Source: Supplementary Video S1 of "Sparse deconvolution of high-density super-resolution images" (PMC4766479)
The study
The authors develop an image-analysis algorithm (SPIDER) that estimates fluorophore positions in wide-field fluorescence frames, and test it on simulated images and on a live cell.

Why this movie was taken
It is the unprocessed camera recording used as the experimental test data. A live human HEK293-T cell expresses DAKAP-Dronpa, a fluorescent protein targeted to the outer mitochondrial membrane and able to switch on and off. Single panel; the display runs from black through red to yellow, apparently with intensity. Constant 488 nm excitation on a TIRF microscope with an EMCCD camera (the text says TIRF, a figure legend epi-illumination). Exposure 30 ms per frame, 1,000 frames, about 30 s; the printed clock runs from 90 to 29970 ms. Original field 512 x 512 pixels, 100 nm per pixel; scale bar 10 µm.

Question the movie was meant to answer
What does the raw signal from the labelled mitochondria look like from frame to frame, can single emitters or blinking be made out, and does anything change in position, shape or brightness during the recording?

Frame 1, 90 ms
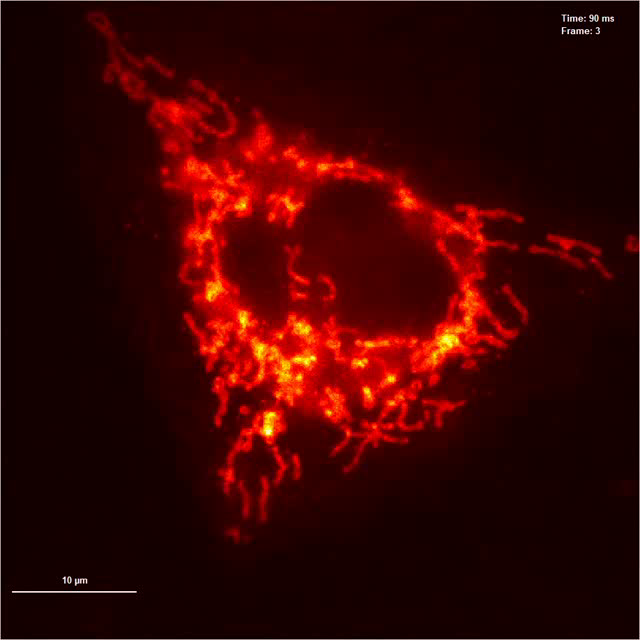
This HEK293-T cell carries Dronpa on the outer membranes of its mitochondria, so the signal maps that membrane rather than respiration or membrane potential. The targeting sequence, from an A-kinase anchoring protein, holds Dronpa on the organelle surface. In other work, mitochondria move along microtubules, divide through Drp1 and fuse through mitofusins, mostly over seconds to minutes, while 488 nm light both excites Dronpa and drives it into a dark state from which some molecules return. Simulations built to mimic Dronpa under such imaging give it about 30 ms on and 300 ms off (PMC5363082). The recording therefore probes two overlapping processes: switching of the label within milliseconds to seconds, and slower movement of the organelles.

At 90 ms, enough label is emitting to outline the whole network, but one frame cannot reveal the dark fraction. The mitochondria crowd around a dark central region, probably the nucleus, and separate tubules reach into the tapering cell extensions, probably along microtubules. Those in the upper-left extension are the dimmest. Short tubules cross the dark region, perhaps above or below a single nucleus or in a groove between two lobes; this image cannot decide. The brightest perinuclear patches probably come from stacked tubules, and the haze around them suggests that light also reaches membrane outside the focal plane. Tubules appear continuous because many emitters overlap within each diffraction-limited spot, so single molecules cannot be distinguished. The network includes curved and looped tubules without widespread fragmentation, but one frame cannot show motion or blinking.

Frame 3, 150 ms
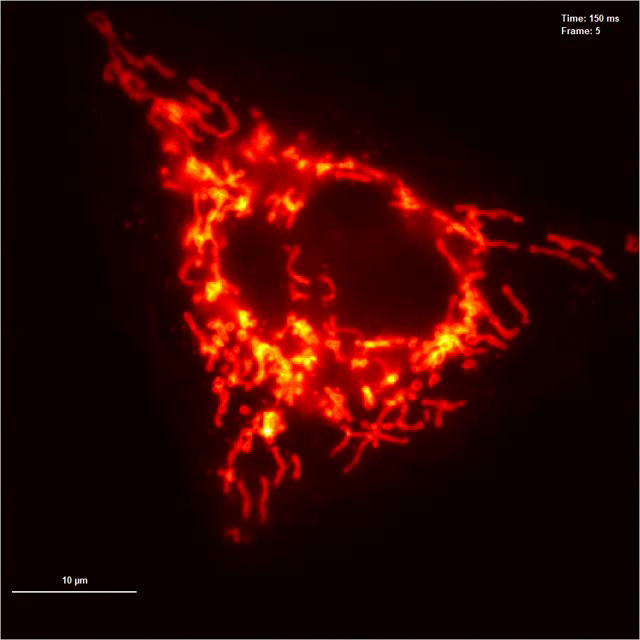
The mitochondrial network holds its arrangement over these 60 ms: the looped tubules, the short tubules across the dark region and the free ends in the extensions keep their positions and shapes. This fits transport in other cells, where even 1 µm/s would carry a mitochondrion only about 60 nm, less than one camera pixel. No fission or fusion is visible.

The tubules look brighter and less grainy while the surroundings darken, a pattern more likely from video encoding or display than from Dronpa switching back on across the cell. The gain is not even: it is about 20% in the upper-left extension and its neighbouring crowd but under 10% below and to the lower right of the nucleus. Individual blinking cannot be judged from this pair. The clearer image reveals small rings among the mitochondria below the nucleus, either curled tubules or rounded organelles whose surface label outlines an unlabelled interior.

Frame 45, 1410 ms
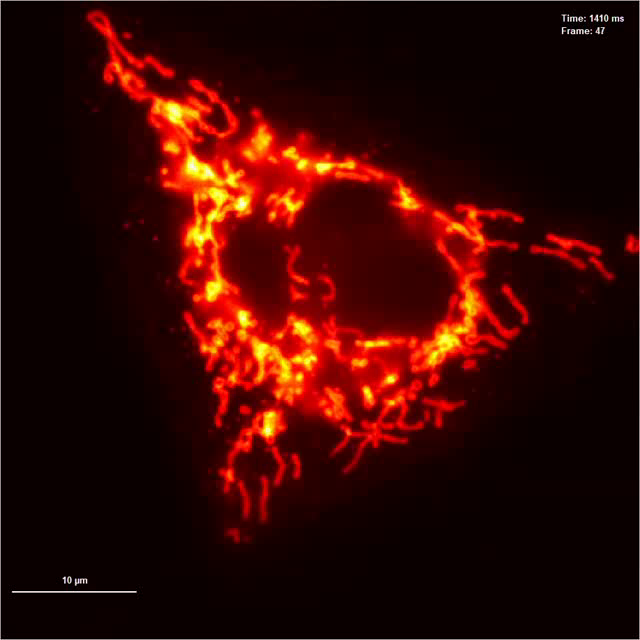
The mitochondria stay almost in place for another 1.26 s. A run at 1 µm/s would now span over a micrometre, yet the free tubules in the extensions, the rings below the nucleus and the tubules crossing the dark region keep their positions and shapes. No clear fission, fusion or sustained fast transport appears; these mitochondria are probably tethered or pausing between runs.

The label signal does change, and mainly at the edges of the cell. It roughly doubles in mitochondria of the upper-left extension and rises about 40% in the adjoining perinuclear crowd and in the right-hand extension, but only about 5% below and to the lower right of the nucleus. Because the tubules have not moved, new membrane arriving cannot explain this. Some Dronpa may be returning from the dark state, but 488 nm light mainly drives switching off. If the light is weaker toward these edges, the strongly lit centre would switch off first, and a rescaled display would then make the edges seem to brighten; slight defocus is also possible. Uniform display scaling alone cannot produce this regional pattern. No single-molecule blinking can be resolved.

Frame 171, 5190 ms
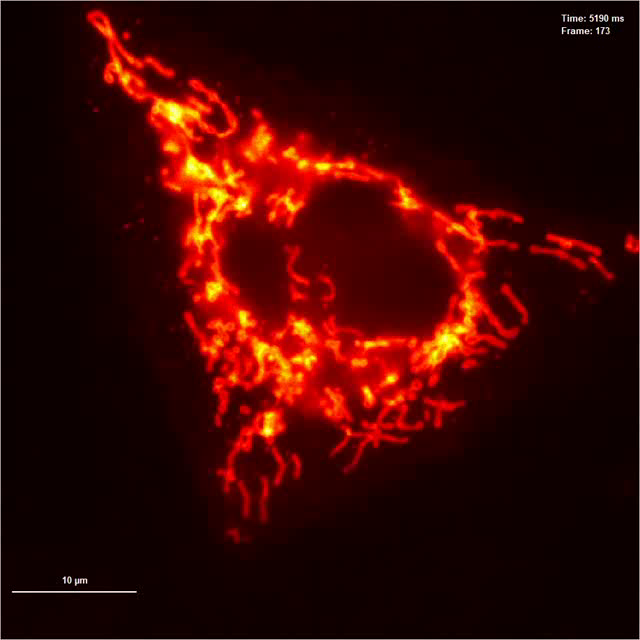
The mitochondrial network stays anchored for another 3.8 s. Steady transport at 1 µm/s would carry an organelle nearly 4 µm, yet the looped tubules in the upper-left extension, the pair crossing the dark region and the star-shaped cluster below the nucleus keep their layout to within a few tens of nanometres. Small changes in the curvature of a few lower tubules and in the outlines of rings are compatible with local wriggling, probably from cytoskeletal forces or thermal motion, but are near the resolution limit. No fission or fusion is evident.

The Dronpa signal diverges between regions. In the upper-left extension it keeps climbing and levels off after about 3.8 s, nearly matching the lower-right perinuclear patch, while it falls by roughly a tenth in the mitochondria left of and below the nucleus and in the lowest tubules. Faster switching off where the 488 nm light is strongest, shown on a rescaled display, would produce both trends; regional return from the dark state would be an unusual response to steady 488 nm light. Display scaling prevents a rate estimate, and overlapping emitters still hide individual blinking.

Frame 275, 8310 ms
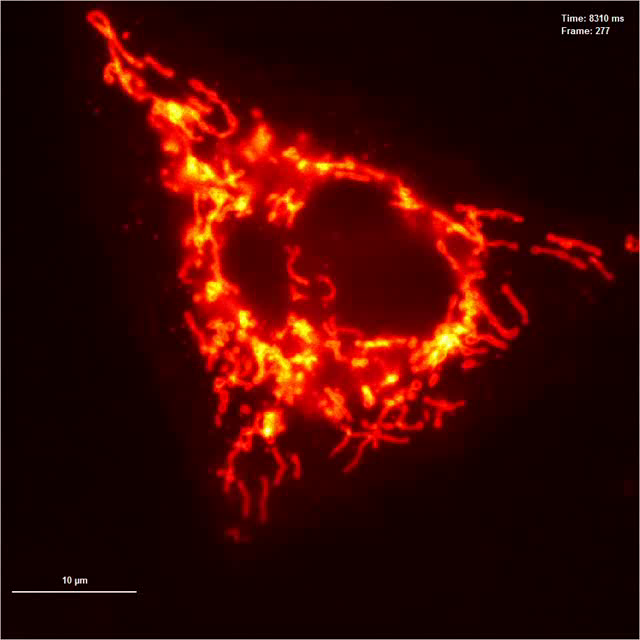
The mitochondrial network remains anchored for a further 3.1 s, with no clear fission, fusion or directed run. The tubules in both extensions, the star-shaped cluster and the pair crossing the dark region all keep their layout. Such stability suggests that most of these organelles are held by cytoskeletal tethers or by contacts with neighbouring membranes, though neither is labelled here. The small rings below the nucleus keep their hollow centres, so they are lasting shapes rather than momentary noise. The short hooked tubule over the dark region varies slightly in outline, but too little to distinguish bending from noise.

The Dronpa signal now shifts the other way between regions: the upper-left extension and its crowd stop rising and slip a few per cent, while the mitochondria below and to the lower right of the nucleus gain nearly a tenth. Since nothing has moved, this is a change in emission or its display. It would fit a dimly lit extension switching off later than the centre. The displayed average hides this, so its steadiness does not show that net switching off or bleaching is slow. Faint puncta outside the network, left of the nucleus, differ between the two times. They could be moving small organelles or a few blinking molecules, but are too dim to identify.

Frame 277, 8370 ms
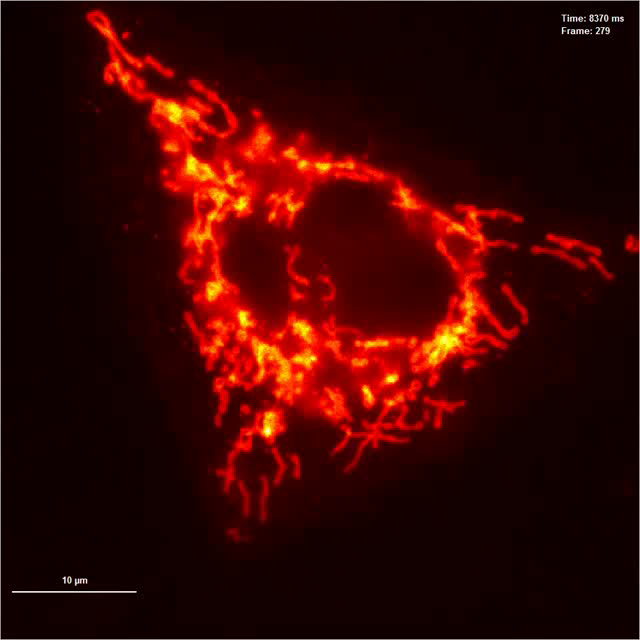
The mitochondrial network does not visibly change over these 60 ms. The looped tubules in the upper-left extension, the pair crossing the dark region and the rings below the nucleus all stay in place, with no fission or fusion. Even at 1 µm/s an organelle would cover only about 60 nm, so this short interval cannot distinguish tethered mitochondria from slowly moving ones.

The Dronpa signal weakens by about a tenth in bright and dim tubules alike, and over the dark region too. Such an even, simultaneous drop is unlikely to be coordinated switching into the dark state, since independent molecules would not all change within two exposures. It is what a display stretched afresh for each frame would give, or a brief fall in the laser, so it gives no measure of switching or bleaching.

Several faint puncta left of the nucleus have also weakened or vanished, while a few remain in place. The differences among them noted earlier may therefore be losses in video encoding, and are poor evidence for blinking or moving organelles.

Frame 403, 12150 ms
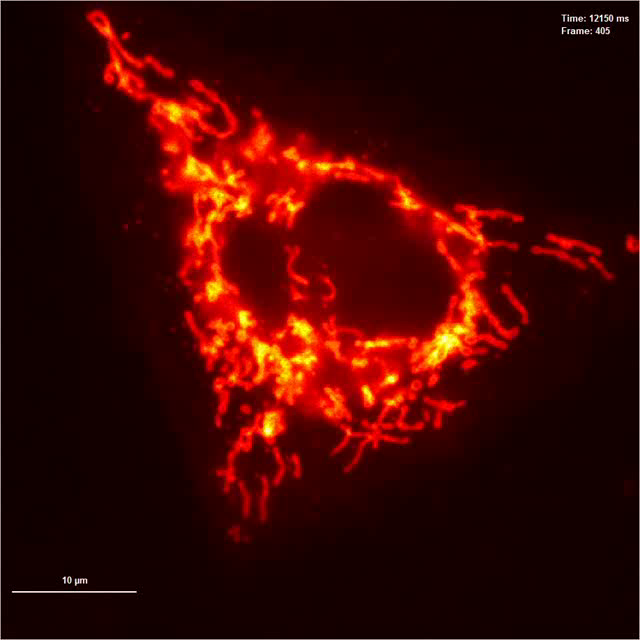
The mitochondrial network stays anchored for another 3.8 s, long enough for steady transport at 1 µm/s to carry an organelle nearly 4 µm. The free tubules in both extensions, the pair crossing the dark region and the rings below the nucleus keep their places, and no fission, fusion or directed run is evident. The arms of the star-shaped cluster and the small isolated fragment at the lower tip of the cell differ slightly in outline. That could be local wriggling of held organelles, but it is too small to separate from noise.

The Dronpa signal recovers by nearly a tenth across most of the network, undoing the drop at 8370 ms, which therefore was not bleaching. The upper-left extension does not share the recovery, so it has fallen further relative to the rest; later switching off in a weakly lit region would explain this. A few faint puncta left of the nucleus are visible at or near their earlier sites. This persistence favours small, nearly stationary labelled or autofluorescent bodies over single blinking molecules, though repeated emission from one site is not excluded.

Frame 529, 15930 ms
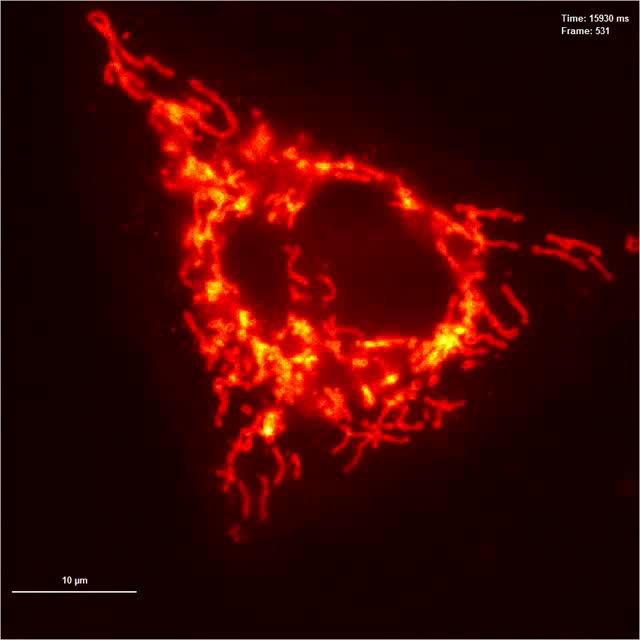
The mitochondria stay anchored for another 3.8 s. The tubules in both extensions, the star-shaped cluster and the pair crossing the dark region keep their positions, with no clear fission, fusion or directed run. The paired tubules across the dark region show no progressive bending, so their earlier differences in outline were probably noise.

The Dronpa signal is weaker throughout, by about 8% in most mitochondria, including the dense patch at the lower right of the nucleus, and by about 16% in the upper-left extension. The shared part resembles the earlier whole-frame swings in display or illumination. The extra loss in the extension continues its decline since about 5 s, and since the tubules have not moved, loss of membrane is an unlikely cause. Net switching into the dark state or bleaching under constant 488 nm light, proceeding more slowly where the light is weaker, would fit; slight defocus is also possible, and no rate can be inferred. The faint puncta left of the nucleus dim too, but this cannot be called blinking.

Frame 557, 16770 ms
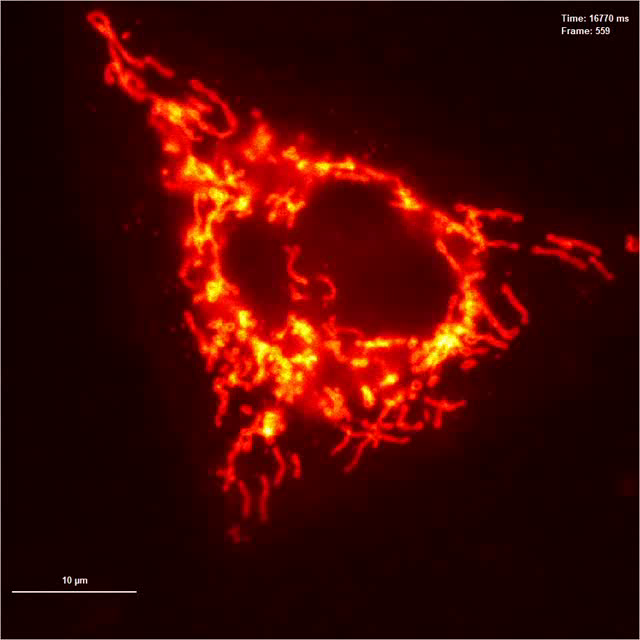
The mitochondria remain anchored for another 0.84 s. A run at 1 µm/s would carry an organelle about eight camera pixels, yet the free tubules in both extensions, the star-shaped cluster and the pair crossing the dark region keep their positions, and no fission or fusion is evident. The hooked tubule over the dark region now reads as a smooth arc, and a small ring below and to the right of the nucleus shows its hollow centre more clearly. Both sit where they were, so they are better resolved rather than remodelled.

The Dronpa signal rises by 12 to 14% across the network, with the haze over the dark region rising equally. This even rise reverses the shared part of the dimming at 15930 ms, which was therefore not lasting bleaching, and points to display scaling or illumination rather than to molecules returning from the dark state. The upper-left extension keeps its lower share relative to the patch at the lower right of the nucleus, so its slower regional loss has not reversed. The faint puncta left of the nucleus also reappear near their former sites, again favouring persistent small bodies over single blinking molecules.

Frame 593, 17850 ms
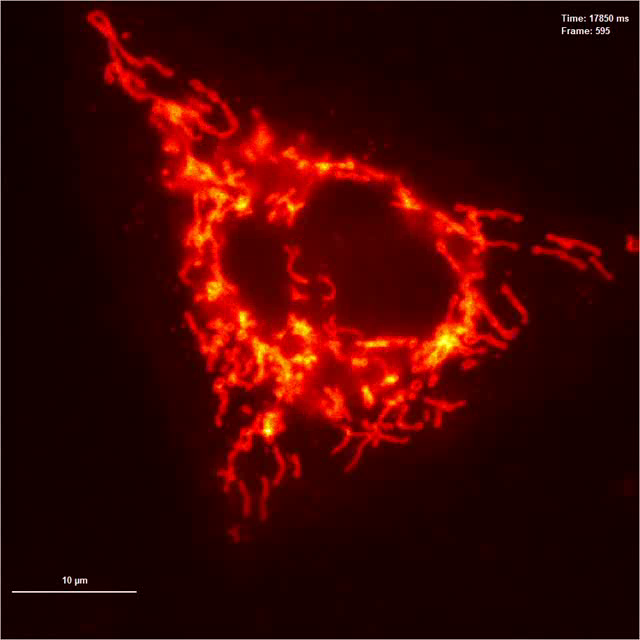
The mitochondria remain anchored for another 1.1 s, with no fission, fusion or directed run. A 1 µm/s run would have carried an organelle about a micrometre, yet the free tubules in both extensions, the pair crossing the dark region and the star-shaped cluster keep their places. The small ring below and to the right of the nucleus loses its clear hollow centre, but it stays in position and this is probably lost detail rather than a change of shape.

The Dronpa signal falls by about 15% throughout the network, as much in the dense patch at the lower right of the nucleus as in the upper-left extension, and nearly as much over the dark region. Local bleaching or switching off would follow local light intensity and should not be so even. The fall also resembles the shared dimming at 15930 ms that soon reversed. Display scaling or a laser fluctuation is therefore the likelier cause, and no blinking can be resolved.

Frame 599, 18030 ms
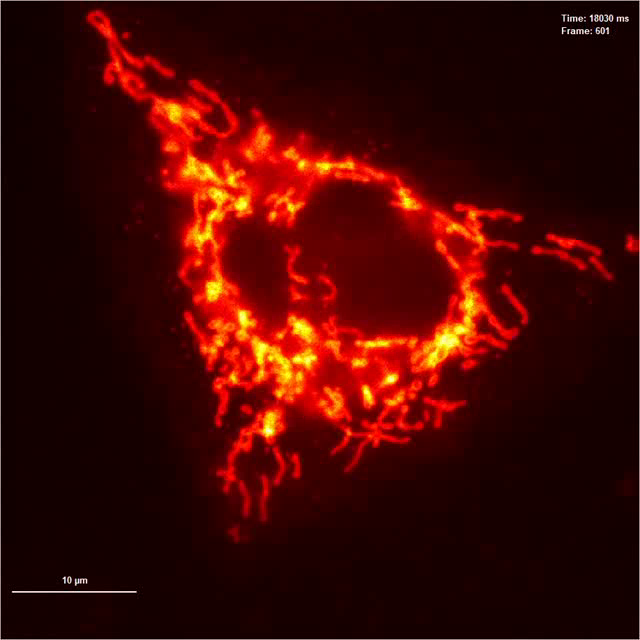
The mitochondria hold their arrangement over these 180 ms. The hooked tubules over the dark region, the loops in the upper-left extension and the star-shaped cluster all keep their positions, with no fission or fusion. Even a 1 µm/s run would cover only about two camera pixels, so this interval adds little evidence for tethering.

The Dronpa signal rises by 16 to 20% over the whole network. Most of the rise comes within the first 60 ms, and it is not steady. Dronpa molecules do return to emission, with simulations that mimic it using off times near 300 ms (PMC5363082), but they do so independently, so a large population should average out rather than brighten together in two exposures. A shift in display scaling or illumination is more likely. The quick reversal also means that the dimming at 17850 ms was mostly not bleaching, which is permanent. Emitters within each tubule still overlap, so individual blinking cannot be resolved.

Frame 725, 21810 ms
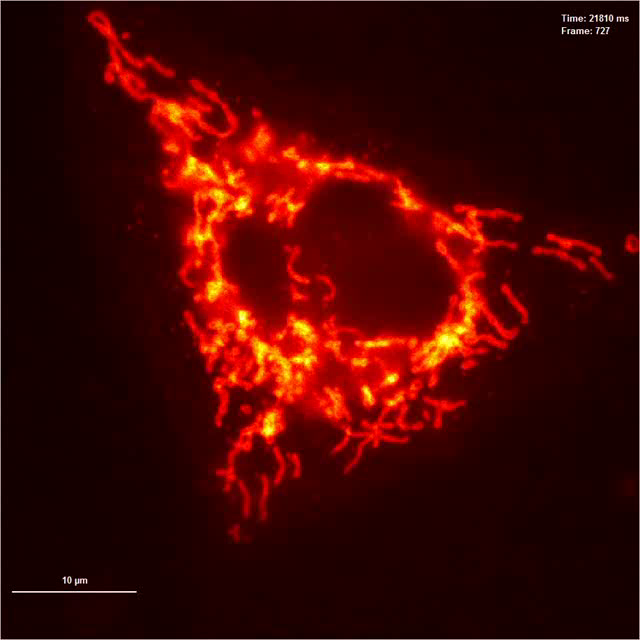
Most mitochondria stay anchored for another 3.8 s, when steady transport at 1 µm/s would have carried an organelle nearly 4 µm, but one changes shape. The organelle cut off by the edge of the field, beyond the right-hand extension, had a bright strip beside a dim centre. From about 18.5 s the strip thins, the near wall moves outward by roughly 0.1 µm and an open ring appears, which then persists. The organelle has probably rounded, curled or turned, so that its outer-membrane label now outlines an unlabelled interior.

Over the dark region, the curved left tubule and the hooked right one edge about 0.1 µm closer, from a gap near 0.6 µm. That is close to the resolution limit. The tubules in both extensions and the star-shaped cluster keep their places, with no clear fission, fusion or directed run.

The Dronpa signal is lower by 6 to 9% everywhere. The evenness and the wavering course make display or illumination changes as likely as net switching into the dark state or slow bleaching. Individual blinking is still hidden by overlapping emitters.

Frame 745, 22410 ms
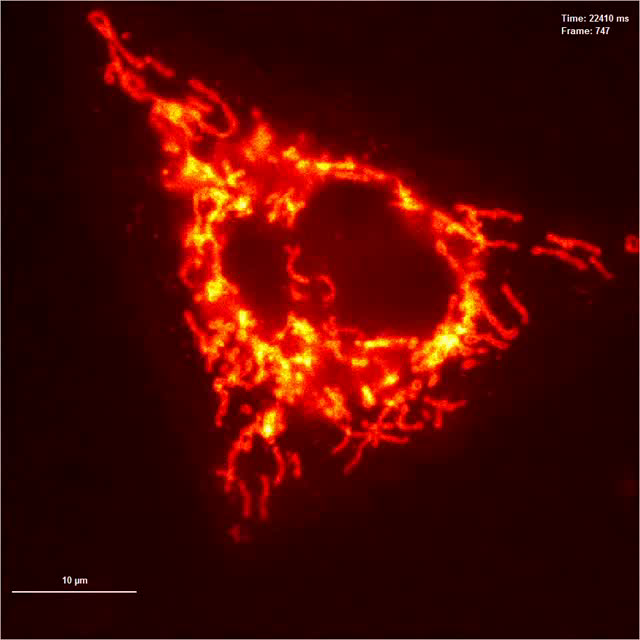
The mitochondria stay anchored for another 0.6 s. A 1 µm/s run would carry an organelle about six camera pixels, yet the free tubules in both extensions, the hooked pair over the dark region and the star-shaped cluster keep their places, with no fission or fusion. The small ring below and to the right of the nucleus again shows its hollow centre at its earlier site, which supports lost and regained detail rather than remodelling.

The Dronpa signal rises by about 11% across the network, mostly in the last 60 ms, together with the haze between tubules and over the dark region. The background well outside the cell rises even more. Molecules returning independently from the dark state should brighten only the labelled membrane and its out-of-focus haze, so this quick shared rise more likely reflects illumination, display or encoding. Bleaching therefore probably explains little of the dimming at 21810 ms. The grain now visible on bright mitochondria could include camera noise and cannot be read as blinking.

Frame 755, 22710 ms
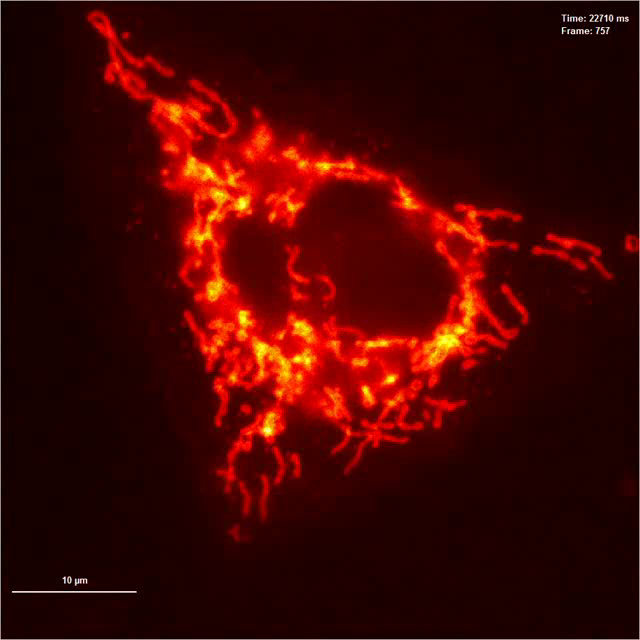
The mitochondria hold their positions for another 300 ms. A 1 µm/s run would carry an organelle about three camera pixels, yet the looped tubules in the upper-left extension, the hooked pair over the dark region and the star-shaped cluster stay in place, with no fission or fusion. This is weak evidence for tethering on its own, but agrees with the longer intervals.

The Dronpa signal falls by about 12% throughout the network, extensions included, undoing the rise at 22410 ms. The haze between the tubules dims as well. The fall is uneven in time, with a distinct drop in the last 60 ms. Light-driven switching off could contribute, but bleaching or independent switching should lower such a large population more smoothly. Fluctuating illumination, display or encoding is therefore more likely, and individual blinking remains unresolved.

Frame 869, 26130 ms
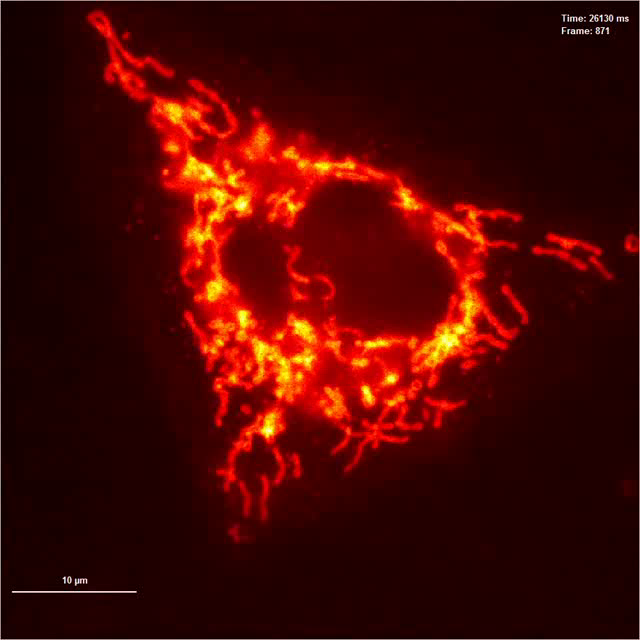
A mitochondrion on the left wall of the dark region sends out a thin tubule, the first clear directed movement in this cell. From about 23.3 s its tip advances over the margin of the dark region, covering roughly 0.6 µm in the first 1.3 s and nearly a micrometre by 26130 ms, while its base stays put. In other mammalian cells, thin mitochondrial tubules extend and retract rapidly as kinesin KIF5B pulls them along microtubules (PMC7478960). That would fit here, but no motor is labelled, and a short tubule swinging outward or into focus could contribute.

The two mitochondria over the dark region also draw closer. The gap between the curved left tubule and the hooked right one narrows from about 0.5 to 0.3 µm, close to the resolution limit. Faint label appears between them, but a clear dip remains, so the blurred tips or a thin link could fill the gap and fusion cannot be claimed.

Elsewhere the mitochondria remain anchored for these 3.4 s. The Dronpa signal is about 11% stronger across the network and haze, an even change that again points to display or illumination; individual blinking stays unresolved.

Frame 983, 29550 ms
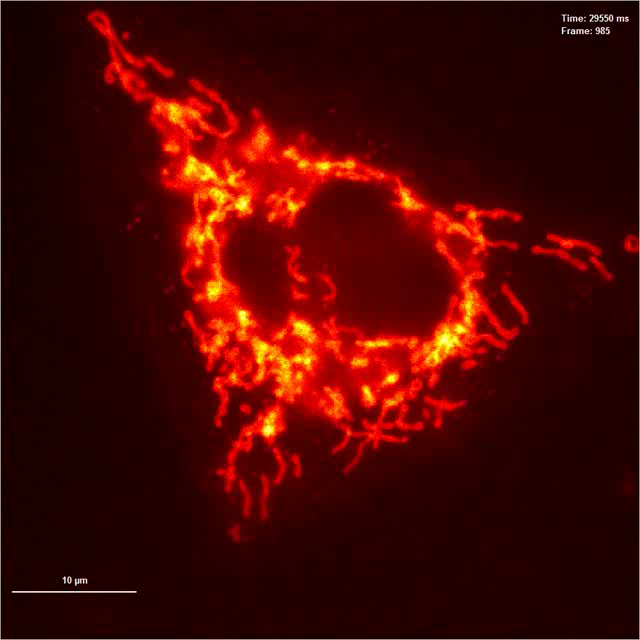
The thin tubule from the left wall of the dark region reaches its greatest length near 27.4 s, then draws back. From about 27.9 s its tip retreats roughly 0.8 µm in 1.6 s, leaving a short stub near its base. A return after about 6 s looks like a failed or exploratory extension, as when a pulled tubule loses its motor or track, though a tubule tilting back out of view remains possible.

The two mitochondria over the dark region separate over the same interval. Their gap stays near 0.3 µm until about 28.3 s, then widens to roughly 0.6 µm, chiefly because the left tubule shortens, and a short side arm becomes visible along it. The tips probably came close and withdrew; a continuous bridge was never clear, so there is no evidence that they had fused.

The other mitochondria stay anchored for these 3.4 s. The displayed Dronpa signal shows no sustained decline, but the background outside the cell has crept upward relative to the network. That would follow if the display stretches a shrinking signal, so bleaching or switching off may be hidden. Dense overlapping emitters leave individual blinking unresolved.

